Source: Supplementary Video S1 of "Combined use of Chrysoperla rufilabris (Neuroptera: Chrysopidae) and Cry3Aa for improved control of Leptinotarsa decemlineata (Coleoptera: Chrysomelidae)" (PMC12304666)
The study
The authors test a predatory green lacewing, Chrysoperla rufilabris, and the Bacillus thuringiensis protein Cry3Aa, separately and together, against larvae of the Colorado potato beetle, Leptinotarsa decemlineata. In laboratory arenas they count prey eaten, surviving beetle larvae and leaf area lost.

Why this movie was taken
It accompanies the discussion of predator behaviour and leaf damage, showing lacewing and beetle larvae together on potato leaf tissue. It is a single-panel, close-up colour view with no fluorescent marker; colours are the natural appearance under the lighting. The assays used second-instar beetle larvae from a general laboratory colony, with lacewing larvae of all three instars. The paper does not say which lacewing instar is filmed, or whether this leaf was treated with Cry3Aa or control solution. No clock, scale bar or label is visible in the frames supplied, and frame interval and magnification are not stated.

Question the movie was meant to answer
How do the lacewing and beetle larvae behave when they share a leaf, and what happens to the leaf meanwhile?

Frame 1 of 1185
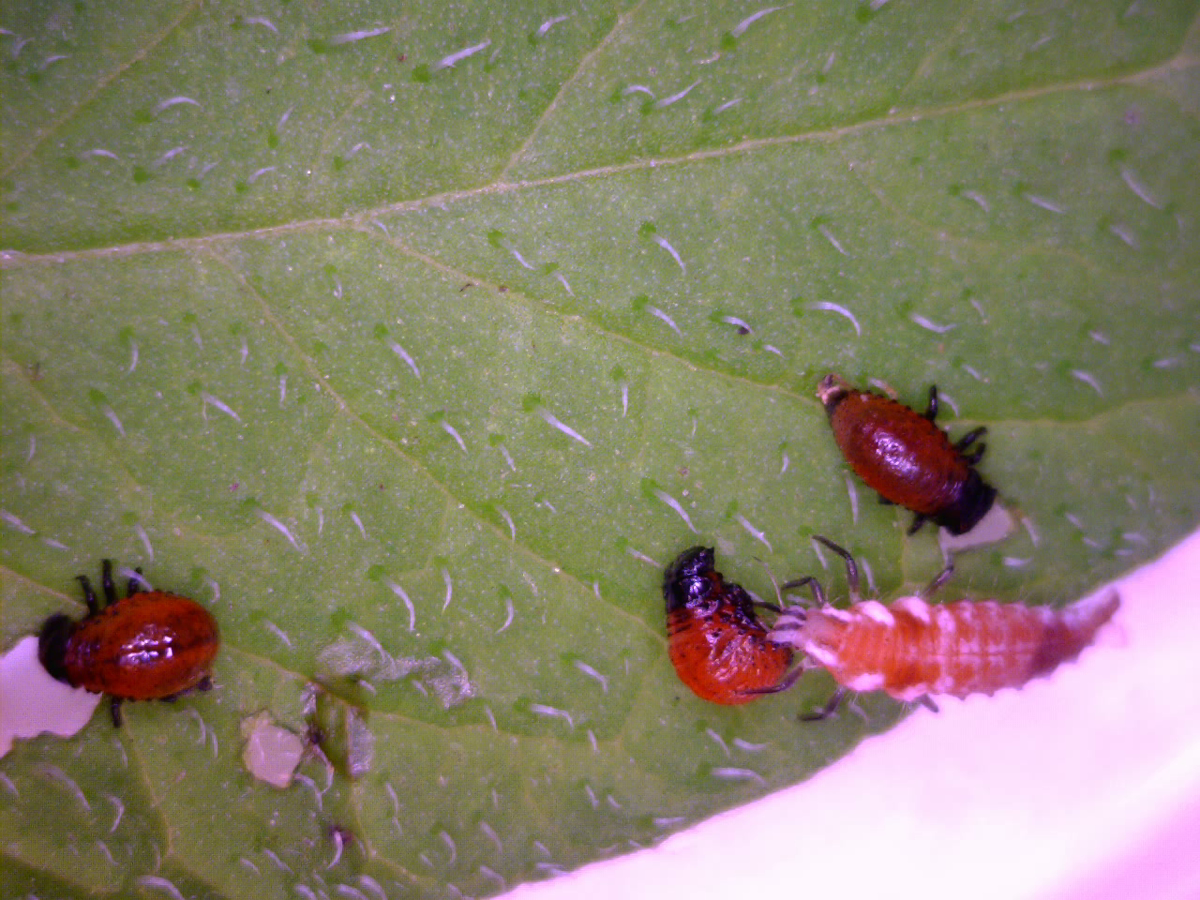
A lacewing larva is already holding a beetle larva as the movie opens, while two other beetle larvae on the same potato leaf are positioned to feed. The predator's head is pressed against its victim's flank and one foreleg lies across the prey, which is bent into a curve; the other foreleg stands beside it. The jaw tips are hidden, so they are probably embedded. In lacewing larvae generally, each mandible and maxilla lock into a curved sickle that delivers venom and saliva and draws liquefied tissue back (PMC9030806), so a meal requires sustained contact. Whether this prey is still alive cannot be judged from one frame; its bend could be struggle or limpness.

The other two beetle larvae each have the dark head at the edge of a gap in the leaf blade, the position of a larva cropping an edge, though the gaps may predate this moment and neither is yet seen biting. One of them stands within about a body length of the predator without evident flight. The leaf's hairs offer the larvae no visible barrier here.

The study asks how predation combines with Cry3Aa, which in other work damages the beetle midgut and suppresses feeding. This leaf's treatment is unknown, so the movie tests behaviour: whether the predator keeps feeding, and whether neighbours flee or keep eating.

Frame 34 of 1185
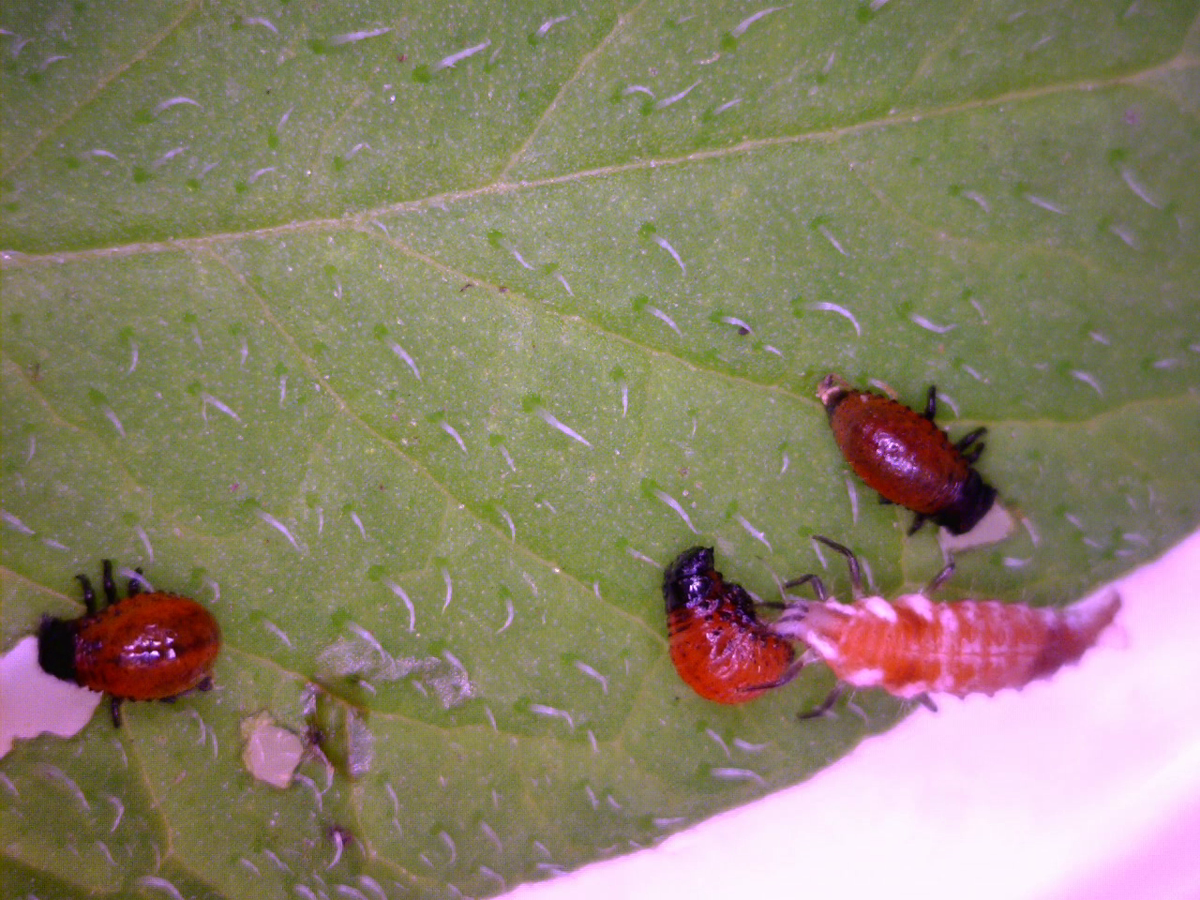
The lacewing stays locked onto the same beetle larva, with its legs planted in essentially the same places and only a slight shift of its head and front body. That steadiness fits a predator already feeding rather than one still subduing prey. Fluid is probably passing through the hidden jaws, but neither its flow nor any shrinkage of the prey can be seen.

The captured larva keeps the same bend, and its legs and head make no clear struggling movement. This weakens the idea that the bend is active struggle and favours a limp or immobilised victim, though so short a stretch cannot establish death.

The two free beetle larvae hold their positions. The distant one changes its head posture slightly at the leaf gap, which could be a chewing movement, but neither gap measurably grows. The nearer one still does not retreat, so a neighbour being eaten has not set off visible flight.

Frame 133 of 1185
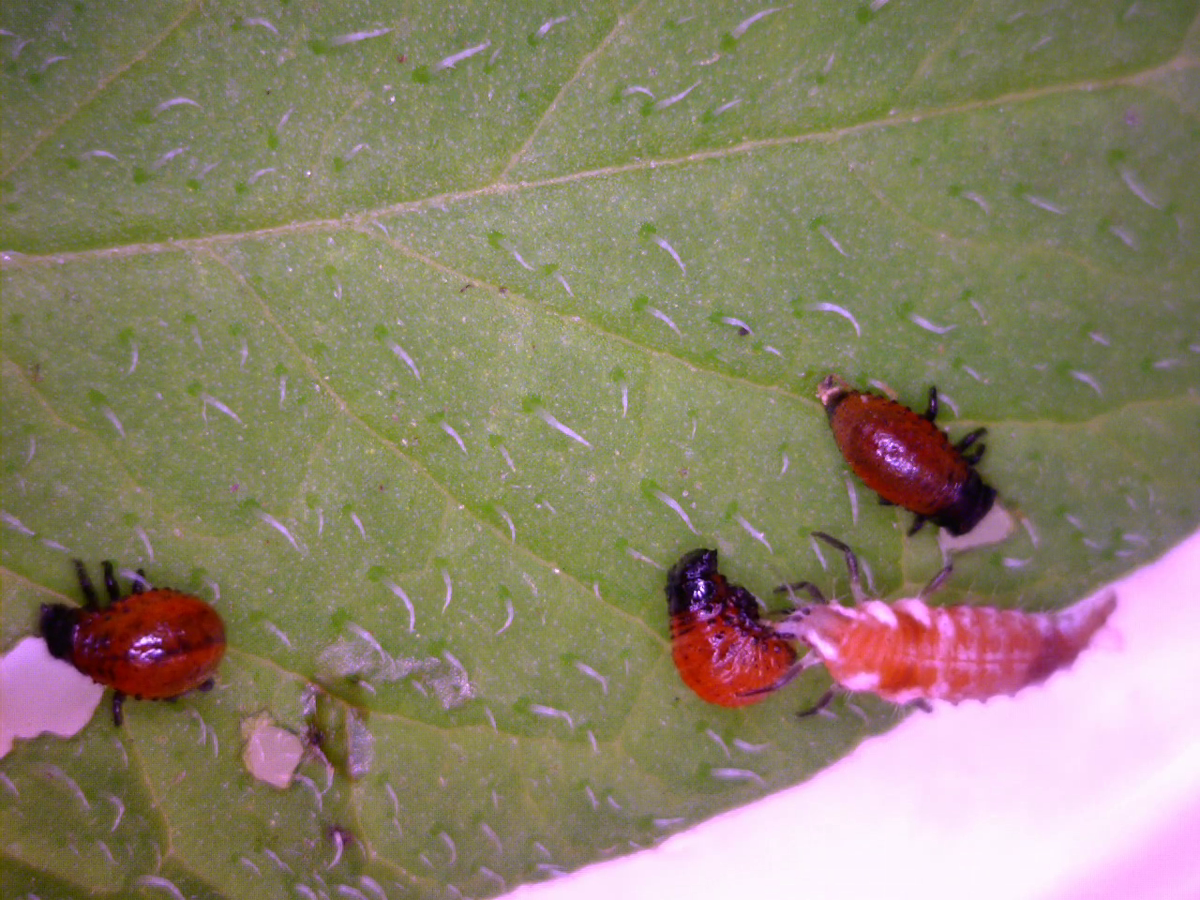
The distant beetle larva is moving its head onto uneaten leaf. From planted feet it works upward past the end of the gap in small forward and back strokes, so its head ends over blade that was in plain view at the start of the stretch, while the lower cut edge it has left becomes exposed. This fits a chewing larva starting on a new section of margin, though its mandibles and whatever they remove are hidden beneath the head.

The lacewing keeps its feeding hold but reworks it twice, early and again at the end of the interval, tilting its head and front body while its feet stay almost in place. Between these bouts it is still. The captured larva shifts a little each time, keeps the same curl and makes no clear leg or head movements of its own. That coupling suggests the mouthparts are anchored in a passive victim, and the adjustments may bring the jaw tips to fresh tissue. Prey volume has not clearly fallen, so extraction remains an inference.

The nearer larva remains beside the predator, with no enlargement of its gap. It does not flee, but active feeding is not demonstrated.

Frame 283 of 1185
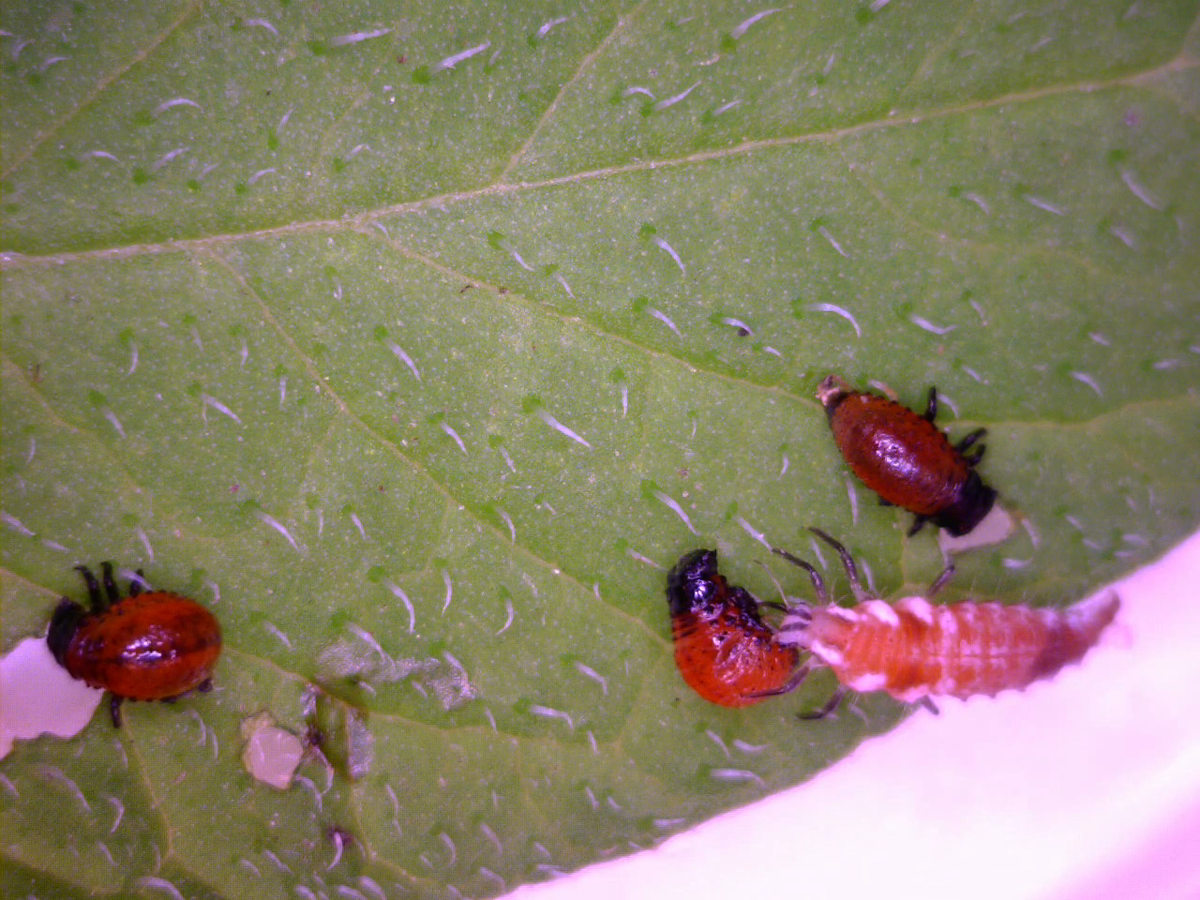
The lacewing is working its mouthparts within the same victim rather than letting go. Partway through the interval its head draws back and turns, exposing two slender, curved jaws: one arches forward to the prey's leg bases while the other still reaches its flank. It then pushes forward until its head is again pressed against the flank. This strengthens the earlier inference that the jaw tips are embedded, and shows that one jaw can be moved separately while the other apparently keeps the hold. Such reinsertion probably brings the tips to new tissue. The foreleg that stood beside the prey steps farther forward on the leaf; the other stays on the victim.

The beetle victim keeps its curl and makes no clear resisting movement even as the jaws shift, further favouring immobilisation. It has not visibly shrunk.

The distant beetle larva keeps stroking its head over the blade it had just covered, then starts to swing back. By the end a thin open sliver shows beside its head, divided from the old gap by a small spur of leaf. This is probably the edge of a fresh bite mark, although that exact strip was under the head before. The nearer larva stays motionless beside an unchanged gap; rest, freezing and illness all remain possible.

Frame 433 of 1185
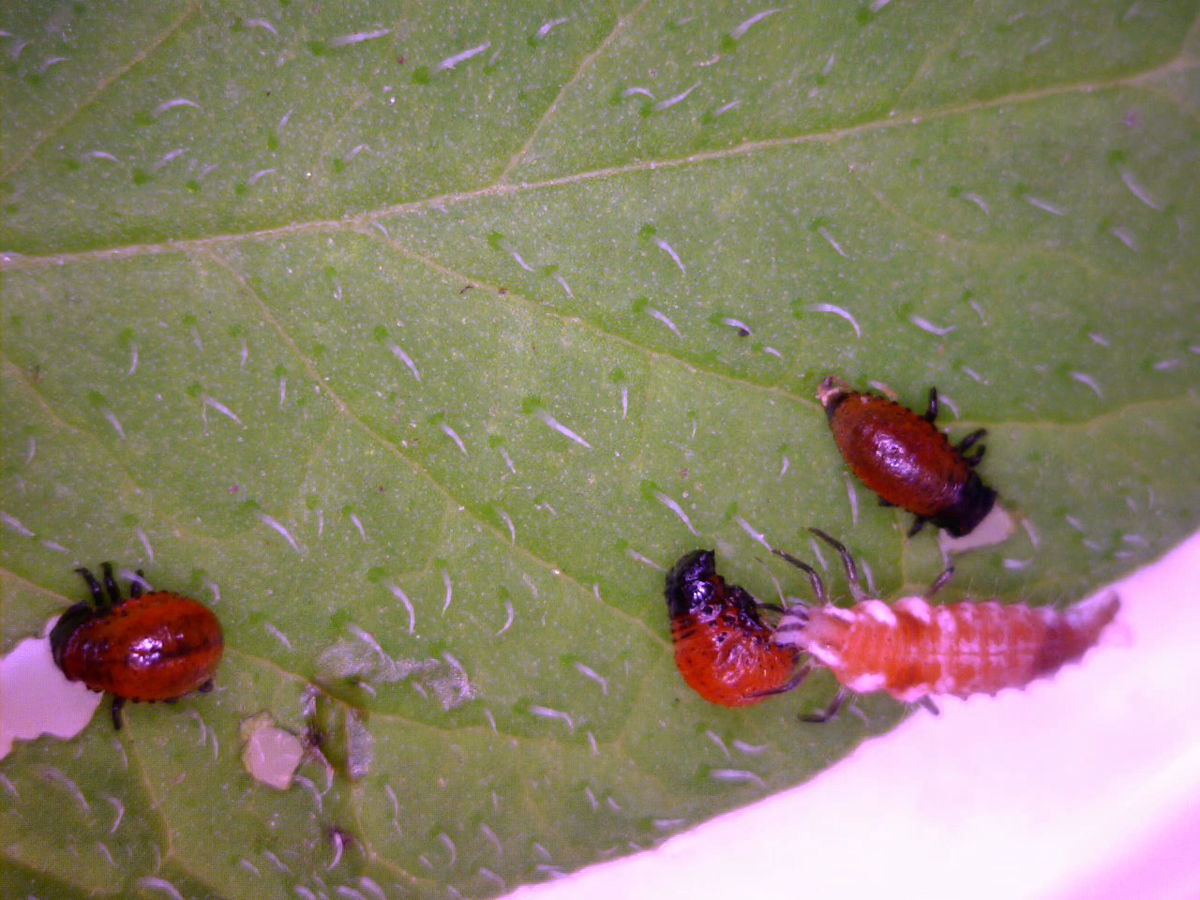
The distant beetle larva has eaten some leaf. From planted feet it keeps stroking its head along the margin while its body eases back, and a crescent-shaped notch opens behind the head, beside the older gap. Part of the crown of this notch lies where green blade was in view early in the movie, so tissue has been removed and not merely uncovered; the rest had been under the head, so the amount is uncertain but small. Each stretch of rim stays put once it emerges, which means the cutting happens where the hidden mandibles are. Chewing beetle larvae generally feed this way, cropping the edge within reach before they need to walk.

The lacewing is almost motionless at the same feeding site. Its victim is equally motionless for as long as the predator is still, which is strong support for a passive prey whose earlier shifts were passed on by the predator. It remains curled and not measurably smaller, so a long meal has yet to show as visible emptying.

The nearer beetle larva still neither flees nor enlarges its gap. Predation and herbivory therefore run side by side: the predator's meal removes one larva from the leaf while leaving another free to feed.

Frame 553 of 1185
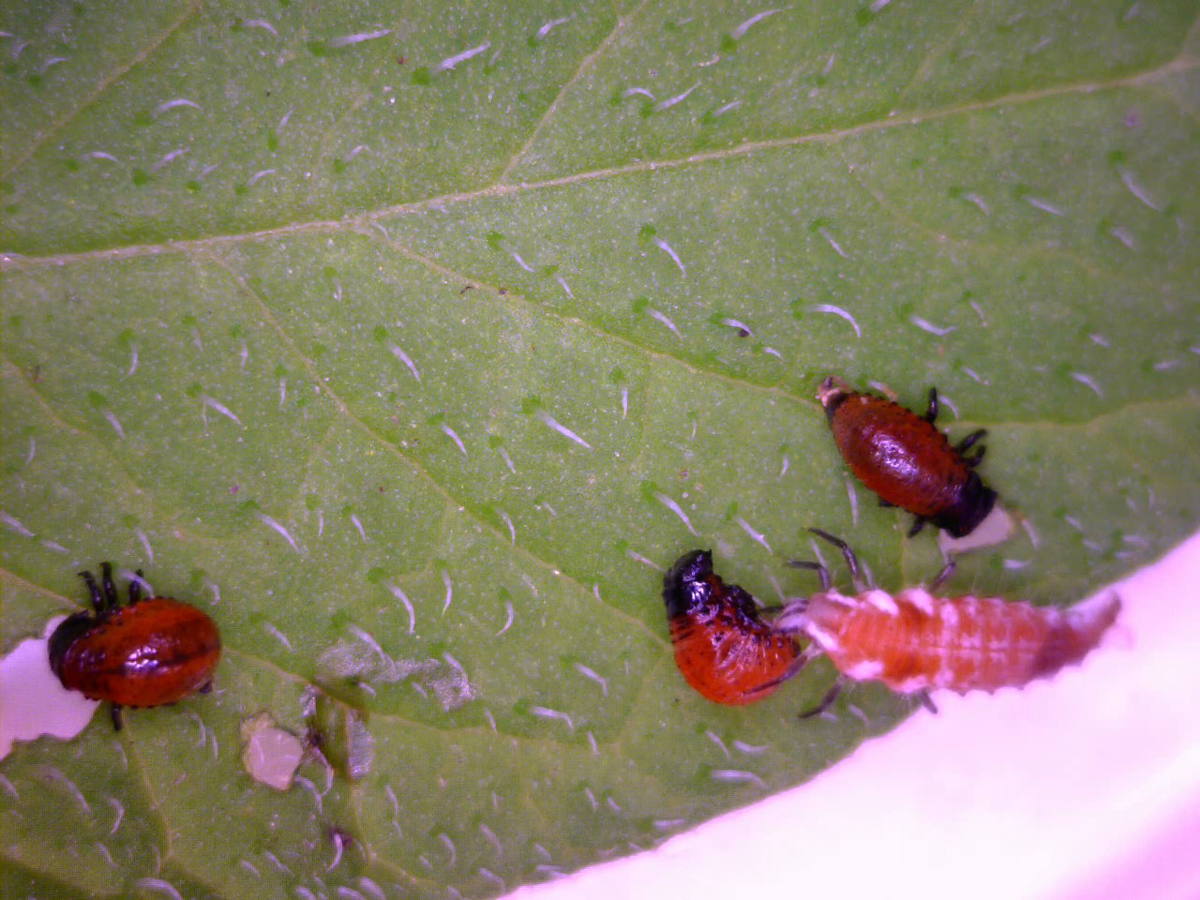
The distant beetle larva goes on feeding along its new notch. It makes several strokes of the head along the margin, then steps its head back late in the interval, leaving more of the curved rim in view. Some of the newly seen opening again lies where blade was visible early on, so this is continued cropping, with the bites themselves hidden.

The lacewing breaks its long stillness. It stays quiet for roughly the first third of the interval and then makes a series of small shifts of head and front body, ending with head and thorax eased back, the front body looking shorter and broader, and the foreleg on the leaf drawn back toward its body. The slender mouthparts still bridge to the prey's flank, so this looks like repositioning within the meal rather than release. Long pauses broken by brief readjustment fit fluid feeding: the lacewing probably drains what it can reach, then shifts its jaw tips. Muscular shortening of the thorax could supply the pull, but sucking itself is not visible.

The victim moves only slightly, when the predator adjusts, and keeps its curl with no clear struggle or emptying. The nearer larva remains still beside an unchanged gap.

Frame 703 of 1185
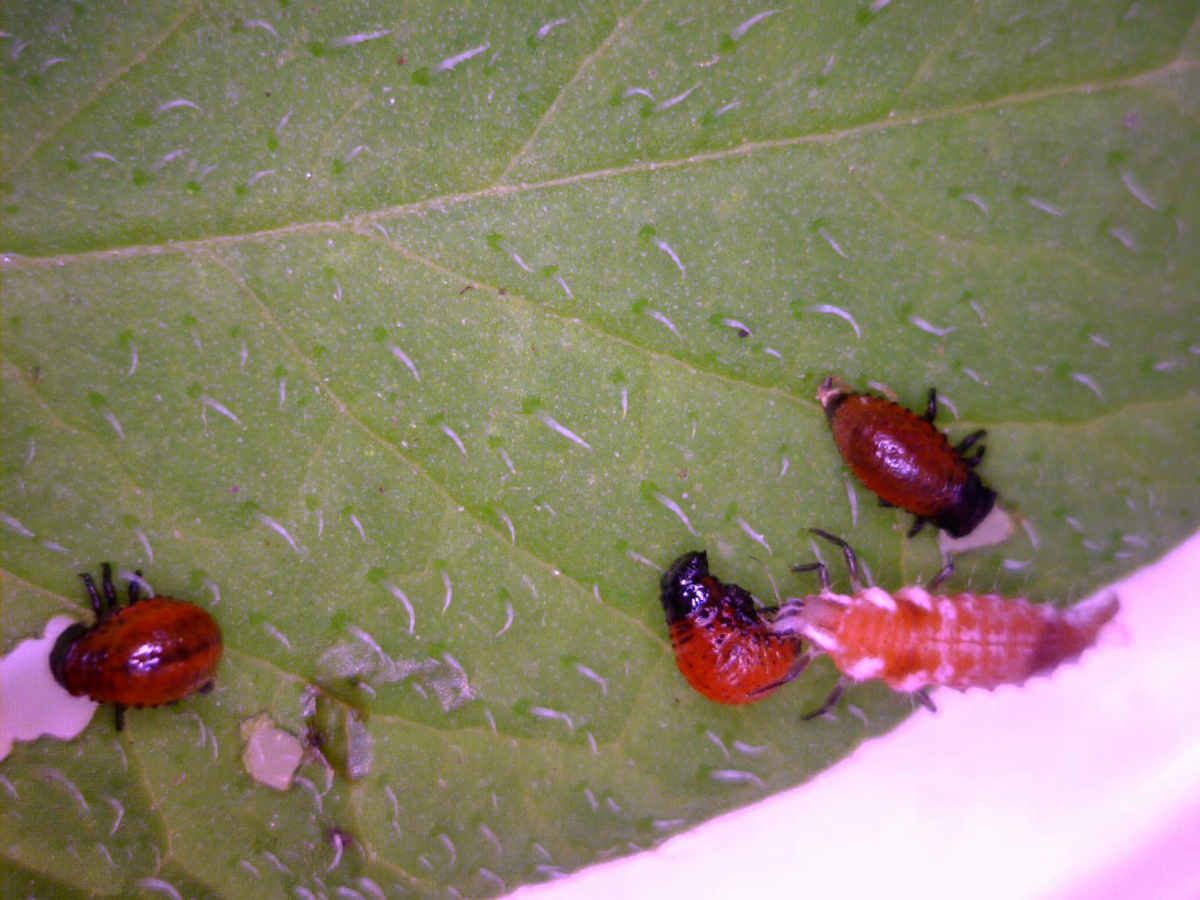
The lacewing finishes its readjustment early in this stretch and then settles into its longest stillness so far. In the opening part it tilts its head and front body again, shifting the jaws within the same flank, and the victim rocks with it without any answering struggle. Once the predator stops, the victim stops too. Contact has survived another bout of movement, which supports reading the earlier retraction as repositioning rather than release. For the remainder neither moves perceptibly, as expected if digestion and suction go on inside the victim.

The distant beetle larva continues to work its leaf edge. It strokes its head along the notch with its feet planted, then abruptly draws back near the end, and the whole crown of the notch comes into view as a smooth scoop cut up toward a vein. Part of that scoop was intact blade earlier. The rim does not recede further once exposed, so the larva takes tissue only where its head is pressed to the edge.

The nearer larva stays still beside an unchanged gap. Its inactivity contrasts with the distant larva's movement, but cannot be assigned to predator avoidance, rest or Cry3Aa.

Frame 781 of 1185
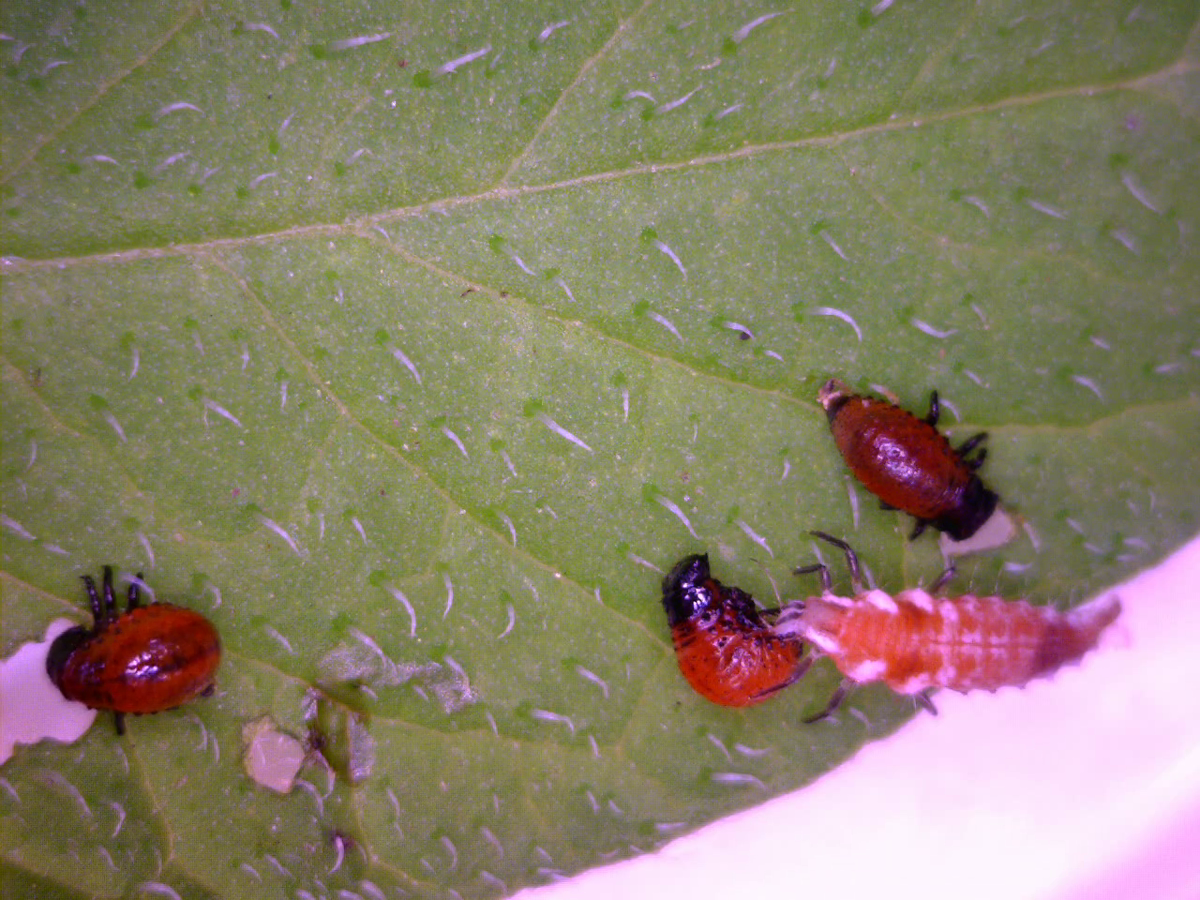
The distant beetle larva returns its head to the notch twice in this stretch. From planted feet it reaches up toward the rim, falls back and reaches again, partly reversing its last withdrawal. The exposed rim does not recede, so if it is biting, it does so nearer the vein, where its head still covers the edge. Actual tissue removal is not demonstrated here.

The lacewing stays anchored, its slender mouthparts still bridging to the same flank and its stance unchanged. Its stillness suits a fluid feeder, because digestion of the prey's tissues and suction occur inside the victim and need little outward movement. The victim keeps its curl and outline, so any drainage is still too small to measure.

The whole scene jolts once midway, a disturbance of the leaf or camera rather than any animal's movement. None of the larvae walks or lets go afterwards. The nearer larva again neither flees nor enlarges its gap, despite the continuing meal beside it.

